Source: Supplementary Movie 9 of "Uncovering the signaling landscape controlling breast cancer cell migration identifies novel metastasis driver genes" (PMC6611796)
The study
The authors use siRNAs to knock down signaling genes, one at a time, in two highly motile human triple-negative breast cancer cell lines, Hs578T and MDA-MB-231, and measure how the cells move.

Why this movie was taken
It belongs to a live single-cell random migration assay. The cells are Hs578T stably expressing GFP (shown in grey), which marks the cells so that they can be segmented and tracked; it is not an activity sensor. They were transfected with a pool of four siRNAs against the transcription factor MXD1 and, after 65 h, reseeded on fibronectin-coated glass in 10% serum medium. Widefield fluorescence, 20x objective, 2x2 stitched fields in a single panel, one frame every 12 min for about 12 h (63 frames). No clock, label or scale bar is seen in the first and last frames. A mock-transfected control was filmed in a separate movie.

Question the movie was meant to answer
How do individual Hs578T cells move and what shapes do they take over about 12 h after MXD1 siRNA?

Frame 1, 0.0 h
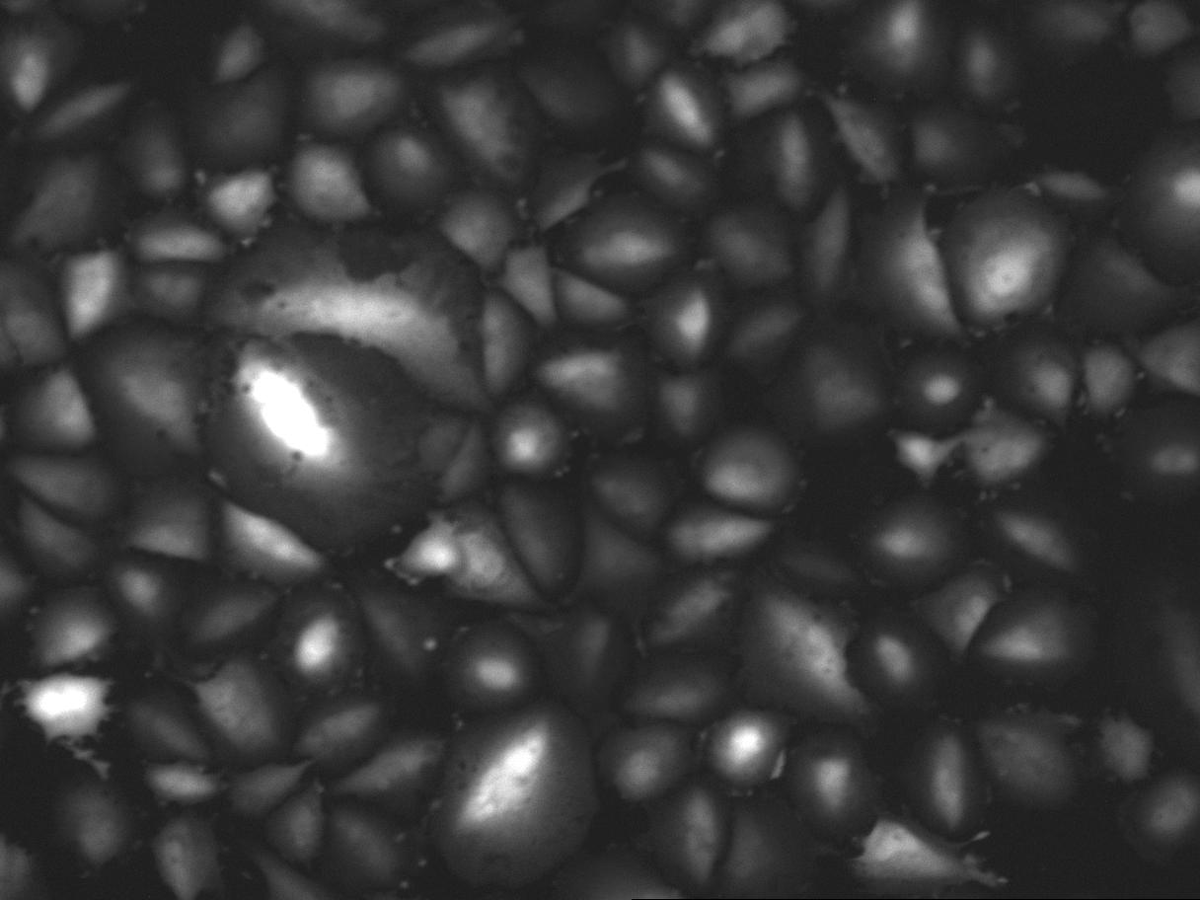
These Hs578T cells are mesenchymal-type breast cancer cells that crawl by binding fibronectin through integrins, pushing out an actin-driven lamella at the front and pulling the rear free with myosin contraction. Speed and shape therefore depend on how protrusion, adhesion and contraction are balanced and polarised. MXD1 works upstream, in the nucleus: in other work it pairs with MAX, competes with MYC for E-box DNA and recruits SIN3–HDAC repressors. Its loss should act slowly, through altered gene expression, and the 65 h of knockdown gives time for that. The movie asks whether the cells' crawling changes; knockdown itself is not visible here.

The cells have already attached and spread, and they sit close together, with many abutting along straight or curved borders and only a few open gaps. Most are compact, oval or polygonal, with a thick, GFP-rich body inside a thin, dim skirt of lamella, and few show a clear front and long tail. Some carry short spiky edges, probably retraction fibres or small protrusions. A few giant cells spread over many times their neighbours' area, perhaps polyploid. GFP differences reflect expression and thickness, not signalling. One frame cannot show motility, and crowding could itself limit elongation, so the mock control matters.

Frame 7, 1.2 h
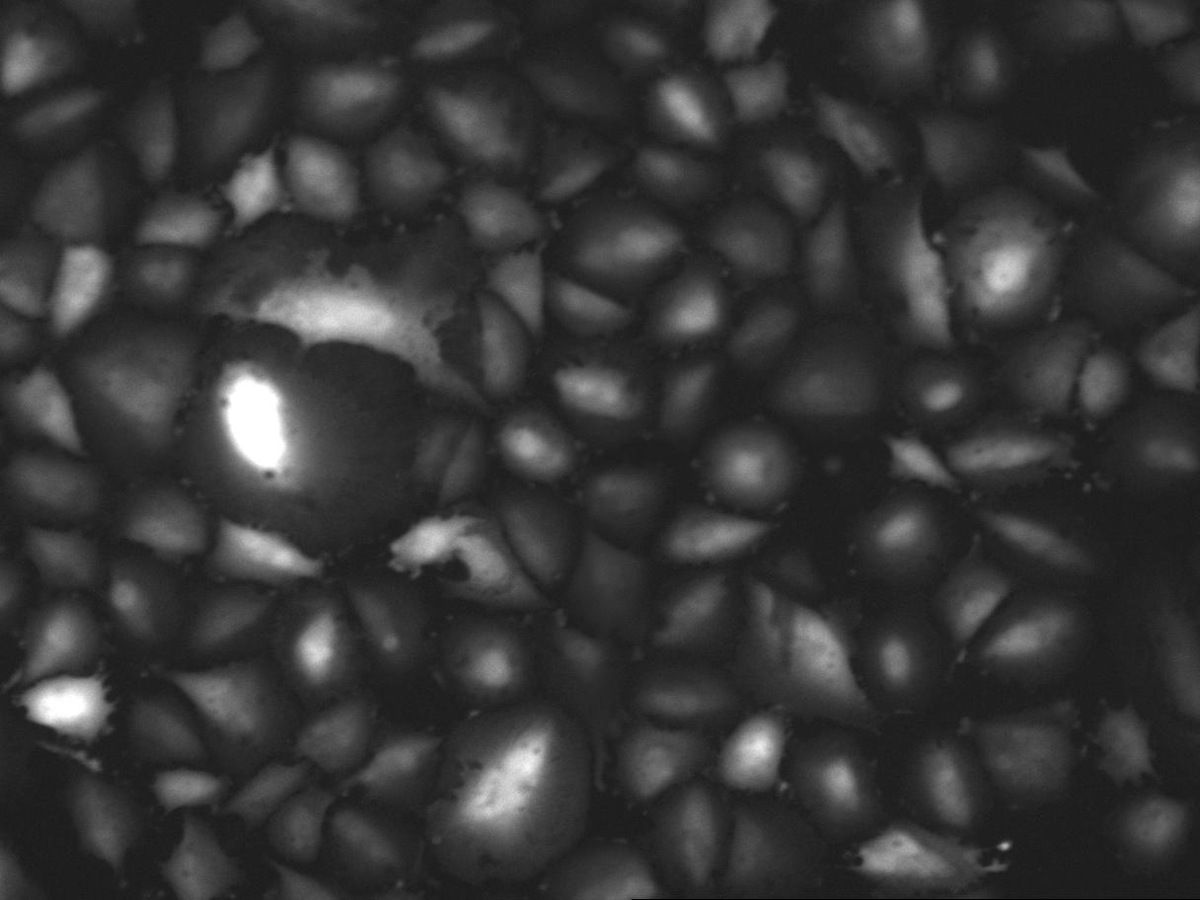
The cells are active at their edges but travel little: most keep the same neighbours and move less than one cell length in 1.2 h. Protrusion, adhesion and contraction are therefore working, but for most cells they have not combined into lasting directional crawling. Crowding may contribute, since contact can halt a lamella. It is unlikely to be the whole reason, because mock-transfected Hs578T cells, filmed at a similar number per field, typically move about three times as far in an hour. One control movie still cannot prove that MXD1 loss is the cause.

The giant bright cell shows slow polarised movement. Its thick body shifts and turns toward one side while the lamella on that side creeps outward, probably as actomyosin repositions the body and nucleus. Its border with the giant neighbour becomes scalloped, and that neighbour's thick region becomes more ragged, suggesting competition for substrate.

Smaller cells change faster. Beside the giant pair, two small overlapping cells of different GFP level begin to separate: the brighter one ruffles and reshapes its edge, and from 0.6 h a dark gap opens between them. Toward the opposite side, a spiky cell stretches into a spindle, throwing out a ragged, short-lived protrusion that largely withdraws by 1.2 h.

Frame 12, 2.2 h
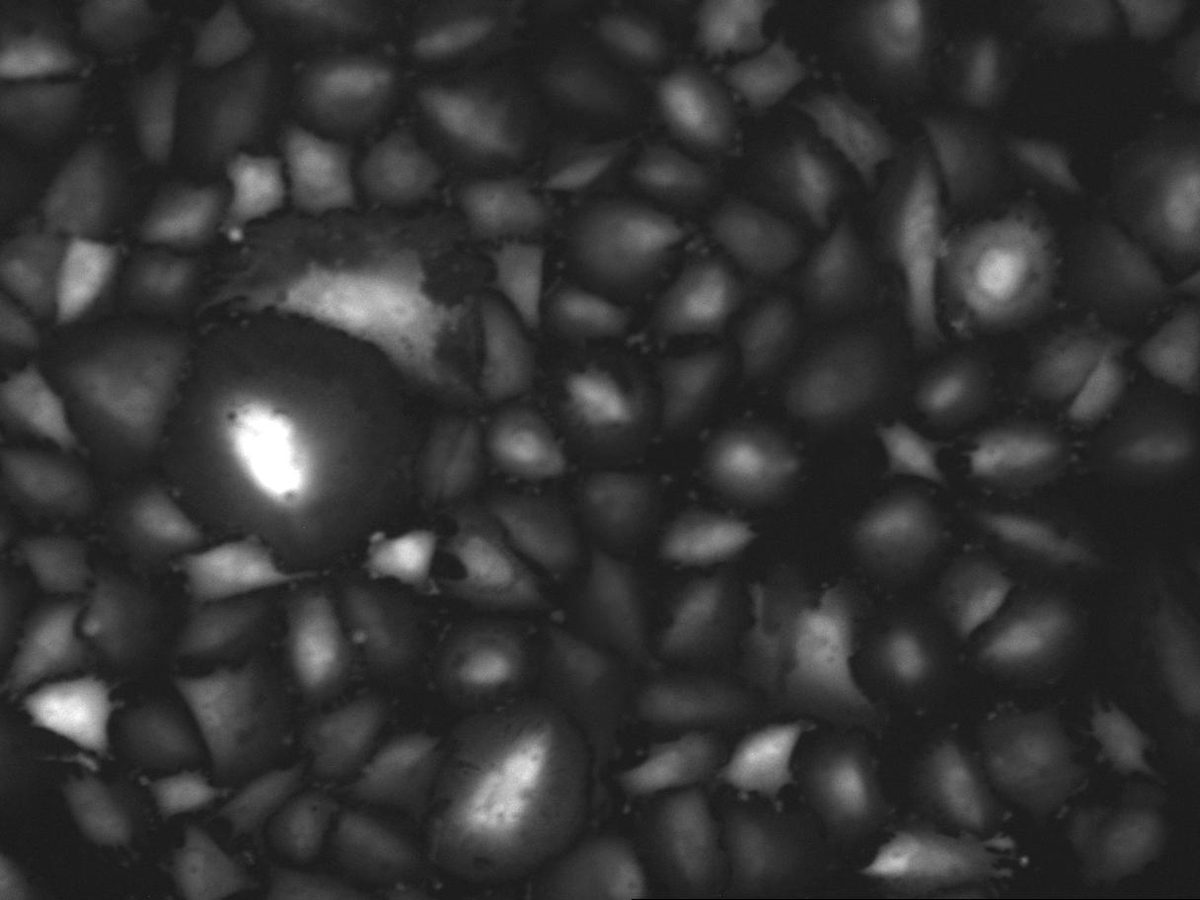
The giant bright cell is losing its lopsided shape and spreading radially. Its thick body drifts to the middle of the lamella, and the notched border with its giant neighbour smooths between 1.8 and 2.0 h into one convex arc. The neighbour's thick region pulls back and leaves a ragged, fibrous margin at one end. Probably the bright cell's lamella fills the notches as the neighbour's contractile edge yields. This weakens my earlier reading of polarised movement: the body looks more like it is centring than leading a migration.

The brighter of the two small cells beneath the giant stretches along the gap and then compacts, staying apart from its dimmer neighbour, so their contact is being given up rather than remade.

Elsewhere, a smooth oval cell becomes angular with pointed corners and its neighbour draws out into a spindle. The earlier spindle goes the other way: it shortens toward an oval and its opposite end turns ragged, so its elongation lasted only about an hour. Most cells still hold their places, so remodelling continues to outpace net travel.

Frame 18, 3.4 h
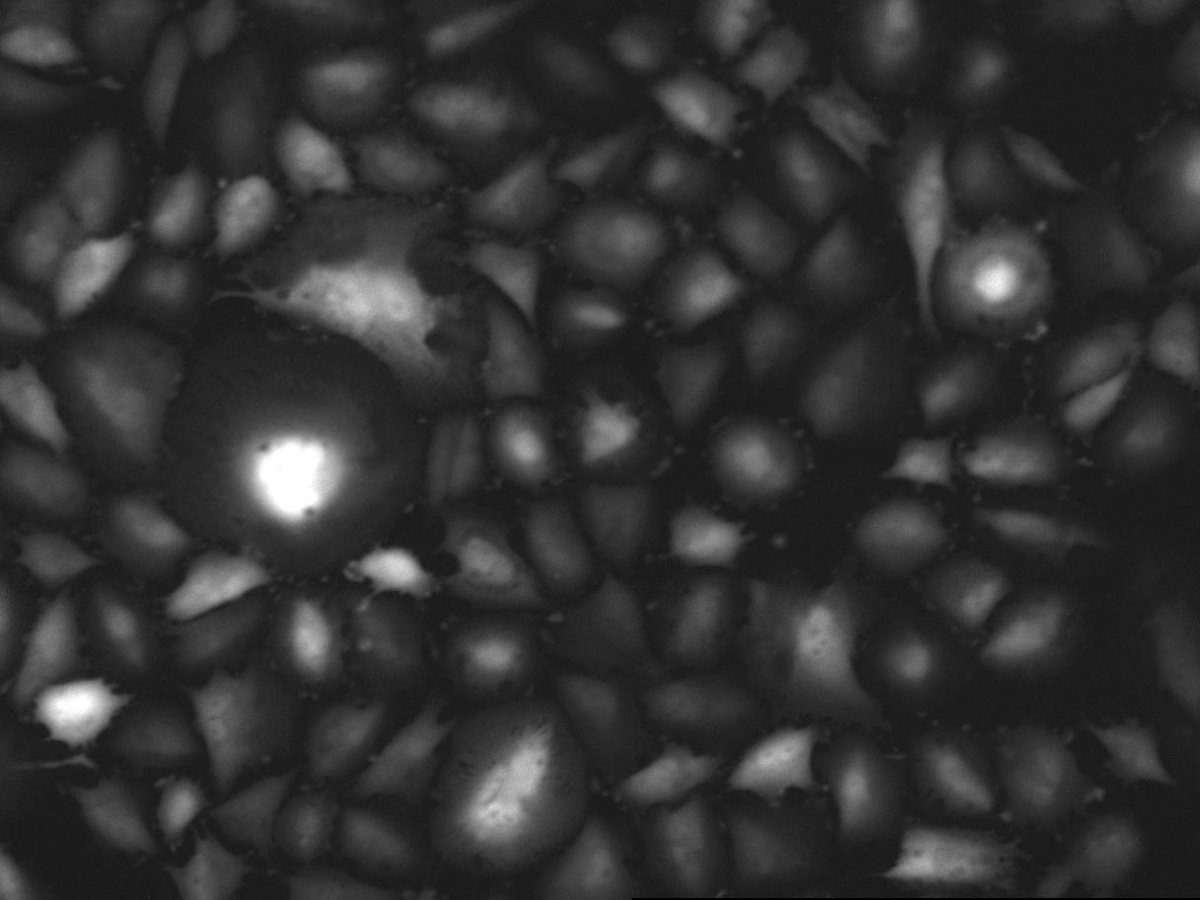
Protrusion and retraction keep changing the cells' shapes, while most cells still keep their neighbours. In the giant bright cell, the thick body draws in from an elongated oval to a compact, nearly round mass, mostly by 2.8 h, and ends farther from the giant neighbour while its flat outline barely grows. My centring interpretation therefore does not hold. Actomyosin probably repositions and rounds the nucleus-rich centre; the lamella stays spread, so this is not mitotic rounding. The neighbour keeps a sharp, fibrous point at one end, consistent with tension on persistent adhesions.

The small bright cell beneath the giant rounds up with a spiky rim, pulls away from its dimmer neighbour, then flattens along the giant's edge. Above the pair, an angular cell becomes a smooth teardrop and shifts toward the neighbour's lamella. Elsewhere a spindle cell broadens at one end above a long tail, while the ragged cell withdraws its protrusions. Polarity thus appears locally, but without sustained travel yet.

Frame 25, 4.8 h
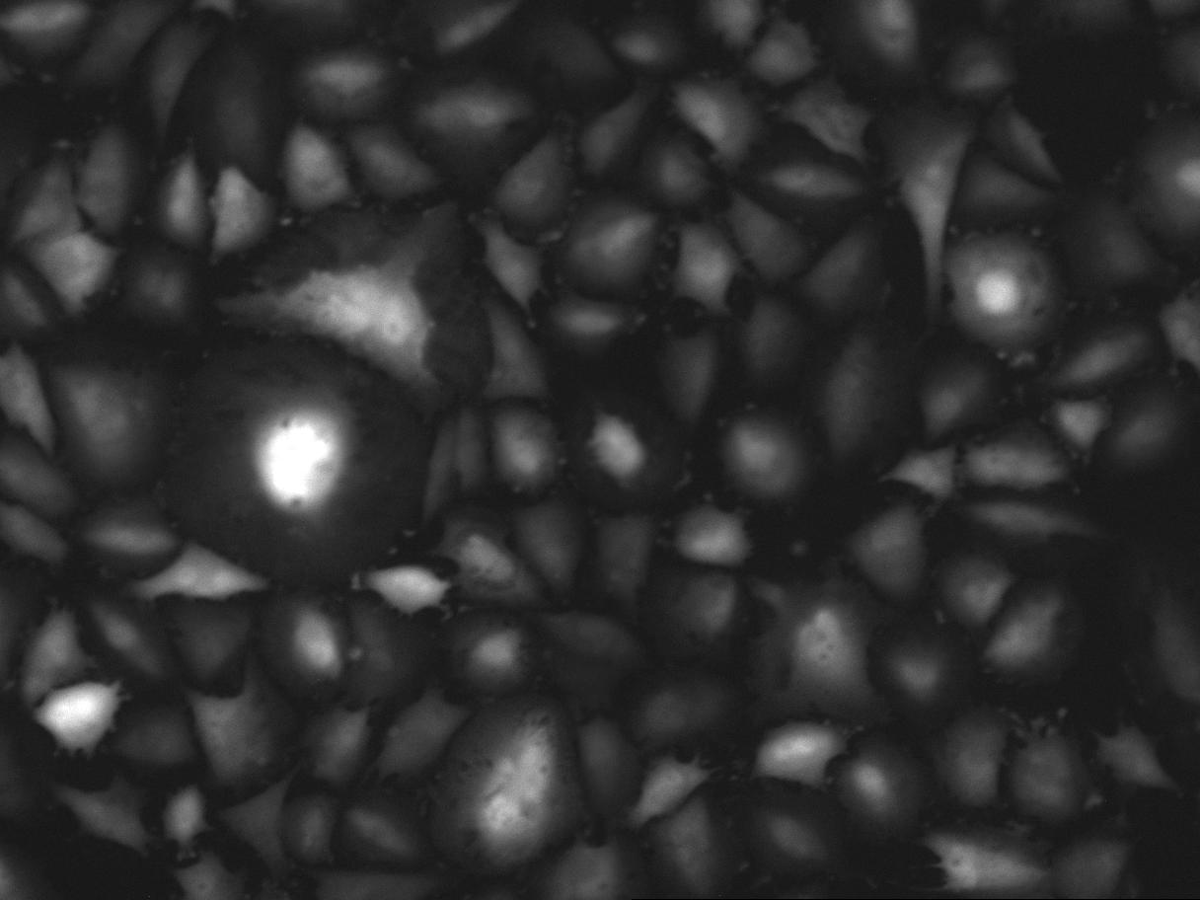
The cells still mostly remodel in place, but a few now couple a spread front to a retracting rear. The spindle beside the round, bright-centred cell opens its broad end into a fan-shaped lamella while its tail shortens, as expected if protrusion dominates at one end and contraction at the other. Near the lower margin, a bright rectangular cell shifts roughly a third of its length, leaving a spiky trailing edge, probably retraction fibres on persistent adhesions. Polarised crawling is therefore possible here after MXD1 siRNA, though how common it is needs tracking and the control.

The giant cell keeps its outline while its thick body drifts back slightly toward its neighbour, so the body wanders within an anchored lamella. That neighbour's thick region becomes more triangular, with a new extension from its far side, suggesting redistributed tension. Two small cells at the giant's border elongate along it, probably because its edge confines their spreading. Elsewhere, the spiky central cell compacts smoothly and a thin spindle shortens into a triangle, so elongation is often temporary.

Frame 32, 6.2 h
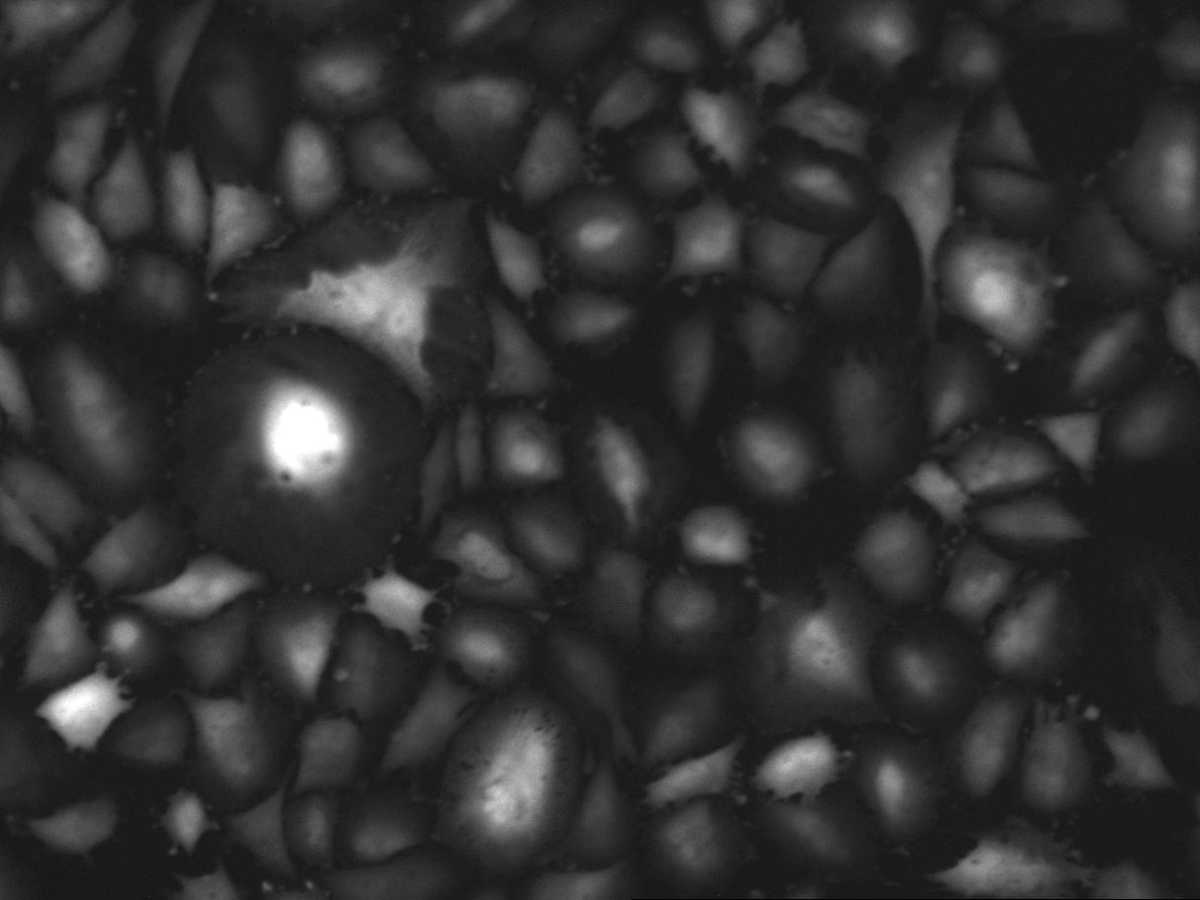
Adhesion and contraction are still being rebalanced cell by cell, with more change of shape than travel. Below the giant cell, a short spindle balls up between 5.2 and 5.6 h, stays round, and by 6.2 h has a small bright centre inside a dim skirt. It may be entering mitosis or have briefly lost adhesion and begun re-spreading; no daughters are visible, so division is unproven.

The giant cell's thick body drifts further toward its giant neighbour while its rim stays round, again showing movement inside an anchored lamella. The neighbour's thick region pulls back from its fibrous point, leaving thin lamella there and a ragged margin, so the tension I called persistent has partly been released or redirected.

The small bright cell at the giant's border turns star-shaped, mostly after 5.8 h, probably contracting between fixed adhesions. The round, bright-centred cell loses its symmetry and extends away from the neighbouring spindle, while a compact central cell elongates. Polarity thus arises locally without much displacement; MXD1's contribution remains unresolved.

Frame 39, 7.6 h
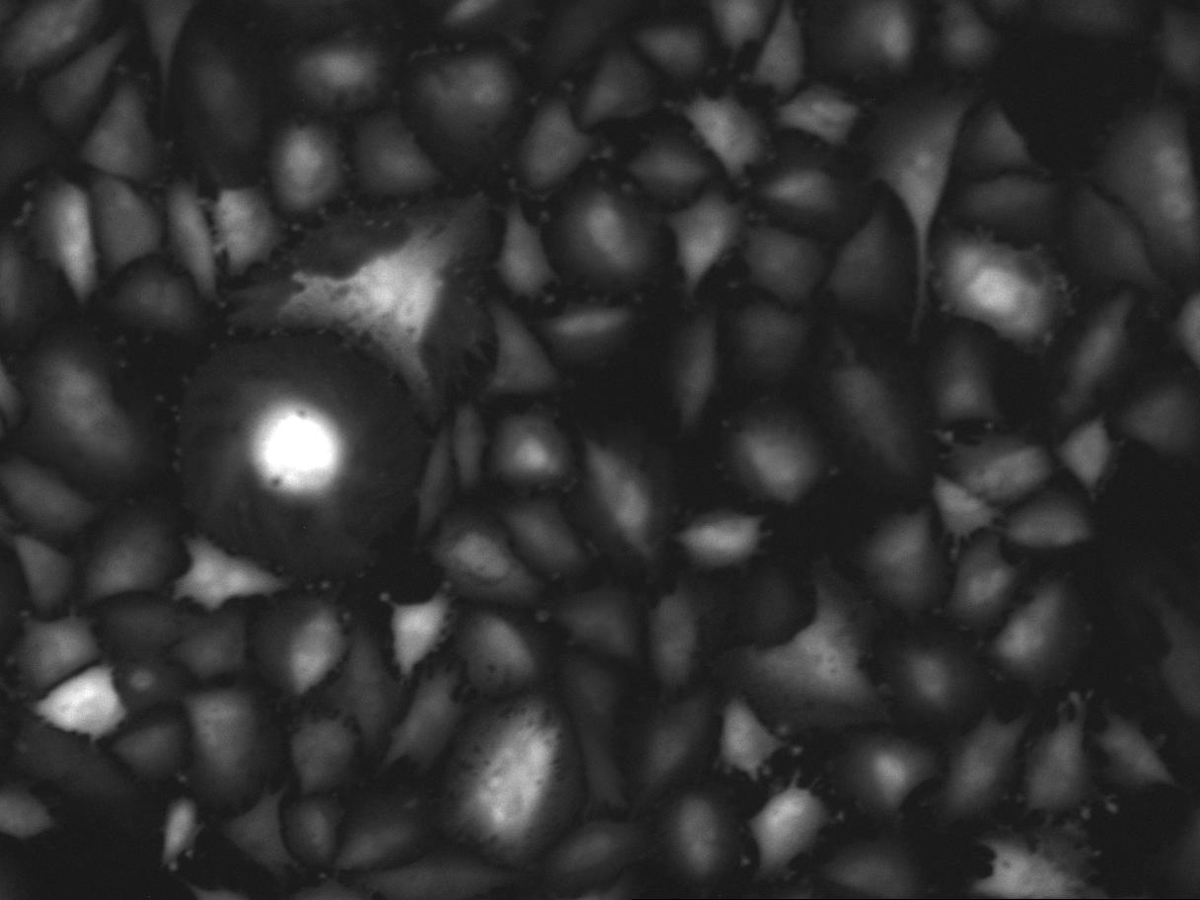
The rounded cell below the giant divides. Its single sphere is replaced at 6.4 h by two bodies moving apart, about 1 h after it began to contract. One daughter is flat by 6.6 h; the other lags as a small dome but has spread a thin skirt by 7.0 h, keeping a compact GFP-rich spot, perhaps cytoplasm not yet flattened. Two separate, spreading bodies fit cytokinesis much better than fragmentation, and show that re-adhesion after division still works.

Real travel is clearer now. Near the lower margin, a flat spindle contracts into a spiky triangle and moves up while its bright neighbour moves down, each by nearly a cell diameter in 1.4 h, so cells that lay side by side slide apart. Knockdown has therefore not abolished translocation, though most cells still stay put.

The giant's thick body stays nearly round and drifts back toward the middle of its unchanged lamella, so its drift toward the neighbour was temporary. The broad central cell abruptly pulls in one side between 6.4 and 6.6 h, leaving sharp arms around a concave edge and exposing a dim cell there. Probably its lamella overlapped that cell and let go under contraction, though the dim cell may also have pushed in. A long-tailed cell's rear thins without releasing, suggesting adhesion there outlasts contraction.

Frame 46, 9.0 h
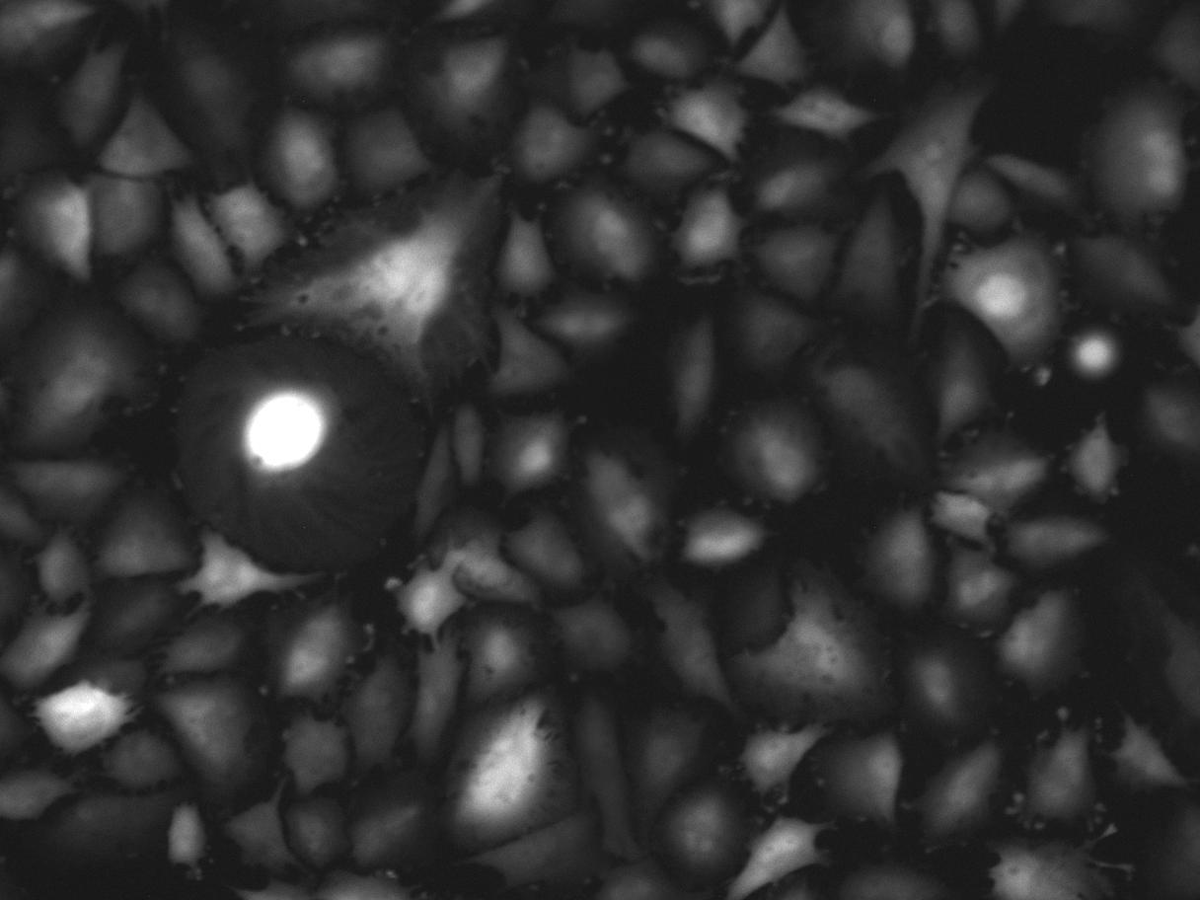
One cell beside the bright-centred cell releases most of its spread area, contracting from a spindle to an oval between 8.4 and 8.6 h, then into a bright sphere by 8.8 h. The speed and smooth outline fit mitotic rounding, but small fragments nearby could be retraction remnants or early blebbing, so death or detachment remains possible. Its bright-centred neighbour keeps a knobbed rim and becomes more angular, with one side drawn in between anchored corners.

The spiky triangle stops climbing by 7.8 h, turns, and shifts sideways by about half a cell diameter until it sits directly above its former bright neighbour. It stays compact with knobbed retraction fibres, so travel here does not require a broad lamella, but it does not hold its direction. Of the two small cells under the giant, the one that had stretched along its edge turns star-shaped and draws out a thin process there, consistent with that edge guiding it; the other stays spiky and presses back against its dimmer neighbour.

The giant neighbour's thick cytoplasm refills much of the thin lamella it vacated, so that retraction was reversible. The giant's body becomes slightly oval and drifts off-centre again. Below it, both daughters of the earlier division remain, the lower one flattened against a much brighter cell, which makes it easy to lose.

